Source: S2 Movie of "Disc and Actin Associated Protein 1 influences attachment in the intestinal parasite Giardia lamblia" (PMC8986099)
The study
Giardia attaches to surfaces with the ventral disc, a microtubule-based, suction-cup-like organelle. The authors study Giardia actin and Disc and Actin Associated Protein 1 (DAAP1), asking what each does in disc structure and attachment.

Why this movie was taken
It is an example timelapse from the fluorescence recovery after photobleaching (FRAP) experiments, used to measure turnover of DAAP1 at the disc. A live trophozoite (strain WB clone 6) carries DAAP1 tagged with mNeonGreen at its own genomic locus; the single grey channel should be this tag. No knockdown is mentioned. Cells were in buffer at 37°C. A 405 nm laser gave a 25 ms stationary pulse. In the experiments, spots in either the ventral groove or the overlap zone of the disc were bleached; which one is used here is not stated. Methods: three images 0.5 s apart up to the bleach, then one every 10 s for 10 min (elsewhere the paper says 12 min). No clock or scale bar is printed.

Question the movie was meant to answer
What happens to the fluorescence of the bleached area over time, and does the cell change position or shape during imaging?

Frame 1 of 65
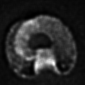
The ventral disc, the organelle *Giardia* uses to hold onto a surface, is seen here face-on in a live trophozoite through its DAAP1-mNeonGreen. Other work describes it as a nearly full turn of spiralling microtubules with attached ribbons and cross-links. It overlaps itself at the overlap zone, surrounds a microtubule-free bare area, and ends posteriorly at the ventral groove, where the ventral flagella pass. A flexible flange skirts it. The domed disc is thought to hold on by suction, perhaps by flexing.

DAAP1 marks a broad band around the dark bare area. It is richest just behind it, in what is probably the ventral groove, with two especially strong lateral patches. One side of the disc, probably including the overlap zone, carries more than the other, although disc tilt could exaggerate this. Faint signal also outlines the rim of the labelled area, which could be the disc margin or the flange. This rim is not the whole cell: in other cells of this study seen by transmitted light, an unlabelled tapering tail extends well behind the disc.

The laser pulse will destroy fluorescence, not protein, in a small disc region. Recovery would require unbleached DAAP1 to arrive by exchange or movement; a lasting gap would mean stable binding. No obvious bleached spot exists yet, consistent with a pre-bleach image, so this is the baseline. The disc looks intact, but one frame cannot show whether the cell is firmly attached.

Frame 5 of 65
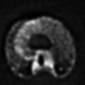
The laser pulse has destroyed the fluorescence of DAAP1-mNeonGreen in an oval patch of what is probably the ventral groove, just behind the bare area and between the two rich lateral patches. The first three frames are unbleached, confirming the baseline; the gap appears abruptly in frame 4, too sharply bounded to be a gradual loss of protein.

One frame later, about 10 s by the stated schedule, the gap is still nearly as dark as background with crisp edges. A large freely diffusing DAAP1 pool should have begun refilling it, so most DAAP1 here is probably anchored to the disc, although slow exchange cannot yet be judged.

Between these last two frames the whole cell turns a few degrees clockwise. Its groove, edge spots and bleached patch move together, so the disc turns nearly as a rigid unit without obvious reshaping. Flagellar beating may have turned it, but the flagella are unlabelled. The cell is therefore not completely fixed in place.

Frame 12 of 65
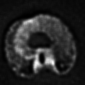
DAAP1 is still not being replaced in the bleached part of the groove. About 70 s after the previous image by the stated schedule, the oval gap is as dark as before, with no narrowing or softening of its edges, although the groove's richest DAAP1 lies right beside it. Tagged protein is therefore neither visibly spreading along the disc from these neighbours nor arriving from the cytoplasm. This strengthens the case that most DAAP1 here is stably bound, probably within the disc lattice, although exchange over many minutes remains possible. Very faint recovery could be hidden by the image contrast.

The trophozoite turns a few degrees back, counterclockwise, and shifts slightly forward, mostly from about frame 9 onward. The groove, gap, bare area and edge spots keep nearly the same arrangement, so the disc moves largely as one piece. The reversal suggests a small swivel in place, perhaps driven by flagella or fluid movement, without detachment.

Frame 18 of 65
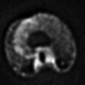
DAAP1 in the bleached part of the groove is still not exchanging. About 140 s after the first bleached image, by the stated schedule, the oval gap keeps its size, sharp border and near-background darkness. The strongly labelled patches beside it are not visibly spreading inward. Slow cytoplasmic exchange would brighten the whole gap, while sliding along the disc would fill it from its edges; neither is apparent. Most DAAP1 here therefore probably stays bound for minutes, although a small exchanging fraction could go unseen.

The trophozoite first rocks back about 3 degrees clockwise and hovers near that angle, then swings about 5 degrees counterclockwise within the last 10 s interval. It also edges slightly forward. The groove, edge spots and gap turn together, and the gap's long axis tilts with them, as expected if the bleached molecules are fixed to the disc. The bare area and disc outline are not clearly reshaped. Flagellar beating or fluid movement may drive the turn, which suggests an attachment that allows some pivoting.

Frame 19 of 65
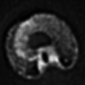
The trophozoite keeps swivelling counterclockwise, by roughly 8 degrees within a single 10 s interval, so the turn that began before the previous frame is continuing. The pivot lies close to the bare area, which barely shifts, while the posterior edge spots sweep the furthest. A cell that had let go would more likely drift or tilt away. This one probably stays against the surface and rotates about its disc, perhaps driven by flagellar beating, although neither the flagella nor the contact with the surface is visible.

The disc turns nearly as a rigid plate. The bleached gap tilts with the groove and keeps its place between the two rich DAAP1 patches, as expected if the bleached molecules are held in the disc. About 150 s after the first bleached image, by the stated schedule, the gap is still dark and sharply bounded, so there is still no visible DAAP1 exchange. The slight dimming of the groove could reflect a small change in focus or tilt.

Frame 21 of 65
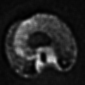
The trophozoite reverses its swivel. It turns about 5 degrees clockwise, most of it in the first 10 s interval and little in the second, undoing part of the counterclockwise turn in the previous note. The bare area again stays nearly still while the posterior edge spots swing around it. Turning both ways about the disc, without clear drift or tilt, fits a cell rocking on its attachment better than one swimming free. Flagellar beating could supply the torque, but fluid movement is not excluded.

The disc moves largely as one piece, and the bleached gap turns upright with the groove. About 170 s after the first bleached image, by the stated schedule, the gap remains dark and distinct between the two rich DAAP1 patches. Repeated movement has not visibly mixed labelled protein into it, which further supports stable DAAP1 binding within the disc.

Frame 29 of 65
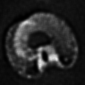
DAAP1 in the bleached part of the groove is still not visibly exchanging, now about 250 s after the first bleached image by the stated schedule. The gap remains near background with a sharp border, and the rich patches on either side keep their positions. Four minutes without visible filling argues against a large pool that swaps with cytoplasmic DAAP1 within a minute or so. Most of it is probably locked into the disc, as expected of a structural component, though only intensity measurements could exclude a small or slower exchanging fraction.

The trophozoite meanwhile swivels about 5 degrees counterclockwise in small, uneven steps, with a clearer one in the last 10 s, largely undoing its earlier clockwise turn. A very faint, out-of-focus haze, probably another trophozoite passing, lies beyond the anterior edge in this last image only. It coincides with that step, but larger turns happened with no neighbour in view. The posterior edge spots swing while the bare area hardly moves, and the gap tilts with the groove. This continued rocking without clear drift fits a cell pivoting on its attachment. Disc shape shows no clear lasting change.

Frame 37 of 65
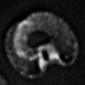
DAAP1 in the bleached part of the groove still shows no visible turnover, about 330 s after the first bleached image by the stated schedule. The gap keeps its size, near-background core and sharp border, and its rich neighbours do not spread into it. With more than five minutes of persistence, most DAAP1 here is probably held in the disc as a stable structural component; a small exchanging fraction would still need intensity measurements to detect.

The trophozoite mostly jitters, with one brief counterclockwise twitch that reverses, then turns a few degrees counterclockwise and holds that angle in the last images. Groove, gap and edge spots turn together around a nearly stationary bare area, without clear lasting reshaping.

Around the time of this last turn, a dim object, probably another trophozoite, appears beyond the cell's posterior flank. No contact is visible. Its movement might disturb the fluid, but similar swivels occurred before it appeared, so it is not needed to explain them.

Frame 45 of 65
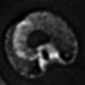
DAAP1 in the bleached part of the groove remains unreplaced, about 410 s after the first bleached image by the stated schedule. The gap keeps its size, near-background core and crisp border, with rich DAAP1 still directly beside it. Nearly seven minutes without visible filling makes even exchange over a few minutes unlikely for most of the protein here. It is probably held in the disc lattice, though intensity measurements are still needed to rule out a small mobile fraction.

The trophozoite is quieter than before. It jitters slightly and ends only about 2 degrees further counterclockwise, with groove, gap and edge spots moving together and no clear change in disc shape. This calm spell fits a cell staying in place on its disc, perhaps with less flagellar or fluid torque acting on it.

The probable neighbouring trophozoite remains faintly visible beyond the posterior flank, with no visible contact. A second, out-of-focus haze, probably another trophozoite passing, lies beyond the opposite anterior flank in frames 41 to 43. This cell turns no more than 2 degrees per interval while it is there, so a nearby passing cell does not by itself produce a large swivel.

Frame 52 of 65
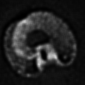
DAAP1 in the bleached part of the groove is still not visibly replaced, about 480 s after the first bleached image by the stated schedule. The gap keeps its size, near-background core and distinct border. The rich patches beside it dim by roughly a tenth, but so does the rest of the disc, which points to focus or imaging bleaching rather than DAAP1 moving into the gap. Eight minutes without visible filling still fits a stable disc component.

The trophozoite rocks slightly at first and reaches its furthest counterclockwise angle in frame 50. It then swings back about 6 degrees clockwise over the next 20 s, mostly in the last 10 s. The groove and gap turn upright together as the posterior edge spots swing, so the disc still moves largely as one piece, without clear reshaping or sign of detachment.

The probable neighbouring trophozoite shows more of its rim around frame 50, then leaves view as this cell turns. Its passage may have stirred the fluid, but the cell made similar swivels before it arrived, so its own flagella remain an equally plausible cause.

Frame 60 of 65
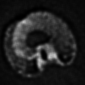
The gap in groove DAAP1 still does not fill, about 560 s after the first bleached image by the stated schedule. It remains near background with a distinct border, and the rich patches on either side have not spread inward. This is close to the end of the planned 10 min, so most DAAP1 here probably stays bound far longer than the recording; a small exchanging fraction would need intensity measurements.

The trophozoite keeps rocking. It turns about 1 degree further clockwise, swings back some 5 degrees counterclockwise by frame 57, then returns about 3 degrees clockwise, ending within about a degree of where it began. The bare area, groove and edge spots keep their arrangement, so the disc shows no clear reshaping or detachment.

A faint, out-of-focus haze, probably another trophozoite swimming past, appears briefly beyond the anterior edge in frame 55 and again farther around it in frame 57. Most of the counterclockwise swing comes in frame 54, before any haze is seen, and the cell turns only about 1 degree per interval while it passes. That weakens, without excluding, the idea that passing neighbours cause the swivels.

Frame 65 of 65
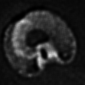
DAAP1 in the bleached part of the groove stays unreplaced to the end, about 610 s after the first bleached image by the stated schedule. Scaled to the unbleached groove beside it, the gap's signal above background never exceeds about 5% of its pre-bleach level and shows no upward trend. Neither cytoplasmic exchange nor sliding along the disc has therefore refilled it in ten minutes. Most DAAP1 here is probably a stably bound part of the disc. Other disc proteins likewise fail to recover for more than 10 min (PMC3243723). A few percent of mobile protein could still escape notice in these processed images.

The trophozoite turns about 3 degrees clockwise by frame 62, then about 5 degrees counterclockwise through to the last image. The gap and groove again turn together. The bare area's pointed corner looks slightly blunter, which may be a change of focus or tilt rather than disc bending.

Over the whole movie, the cell rocks both ways about its disc and ends about 15 degrees counterclockwise of its start. The disc's centre has also crept forward and toward its brighter flank by about 7% of the labelled width, which could be slow gliding or stage drift. Rocking with so little displacement and no lasting reshaping fits sustained attachment that permits pivoting, perhaps driven by flagella, although neither attachment nor flagella were imaged directly.

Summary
*Giardia*'s ventral disc behaves here as a durable scaffold, with DAAP1 apparently built into it. DAAP1-mNeonGreen marks a broad band around the bare area. It is richest in what is probably the ventral groove, with weaker signal at the rim of the labelled area. By the stated schedule, the laser bleached an oval patch of groove between frames 3 and 4. The gap was still sharp and near background about 140 s after the first bleached image (frame 18), 410 s (frame 45) and 610 s (frame 65). Neither cytoplasmic exchange nor spread from the rich neighbouring DAAP1 visibly refilled it, so most molecules there are probably stably bound. Other disc and lateral-crest proteins also failed to recover for more than 10 min, whereas alpha-2 annexin, only transiently on the disc, does recover (PMC3243723).

The trophozoite meanwhile rocked both ways about its disc, over a range of about 24 degrees, including about 8 degrees counterclockwise in one interval (frames 18–19). It ended about 15 degrees counterclockwise of its starting angle. Groove, gap and edge spots turned together, within about 2 degrees of each other. This fits sustained attachment that permits pivoting, perhaps driven by flagella, though neither was imaged directly.

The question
The bleached area shows no visible recovery in about ten minutes. The groove is intact in frame 1, and the gap, which appears in frame 4, keeps its size and border in frames 18, 29, 45 and 65. Scaled to the unbleached groove beside it, its signal above background stays at or below about 5% of the pre-bleach level, with no upward trend. The whole disc dims by about a sixth, mostly late, so part of the fading beside the gap is imaging bleaching or focus. A mobile fraction of a few percent, or exchange over hours, needs raw intensities and replicate cells.

The cell does change position. It swivels repeatedly (for example frames 4–5, 17–19, 50–57 and 62–65), and its disc's centre creeps forward and toward its brighter flank by about 7% of the labelled width, which could be slow gliding or stage drift. A cell that detaches in the study's other movie moves several micrometres and turns sharply within a frame or two; nothing like that happens here. The labelled disc shows no clear lasting change of shape; small changes in the bare area's outline could be focus or tilt. The unlabelled tail and flagella cannot be judged.

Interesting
1. The trophozoite pivots in both directions around a nearly still bare area. Its grip may resist lifting more than twisting. The rotation is certain; attachment and cause are not. Anterior flagella have been proposed to drive rotation, although attachment itself persists without normal flagellar beating (PMC3150270). Hazes that are probably passing trophozoites sometimes coincide with small turns (frames 29, 35), but the largest turns (frames 5, 18 and 19) come with no neighbour in view. Interference reflection imaging with labelled flagella, controlled flow, and flagellar-motility knockdown would separate flagellar torque from fluid movement.

2. DAAP1 is uneven along the disc: one flank, probably including the overlap zone, stays more than twice as bright as the other throughout. Stacked disc layers or extra binding sites could explain this. I am confident of the asymmetry in this cell, less so of its cause, since tilt may contribute. Three-dimensional imaging of many cells, normalised to another disc protein, would test it, and bleaching the weak flank would show whether DAAP1 is equally stable there.

3. Discrete DAAP1 spots at the posterior rim of the labelled area, and one inside the dark pocket beside the groove, persist and turn with the cell. They may mark anchored sites, perhaps near flagella; this is a guess. Co-labelling tubulin and flange proteins, and bleaching single spots, would test it.

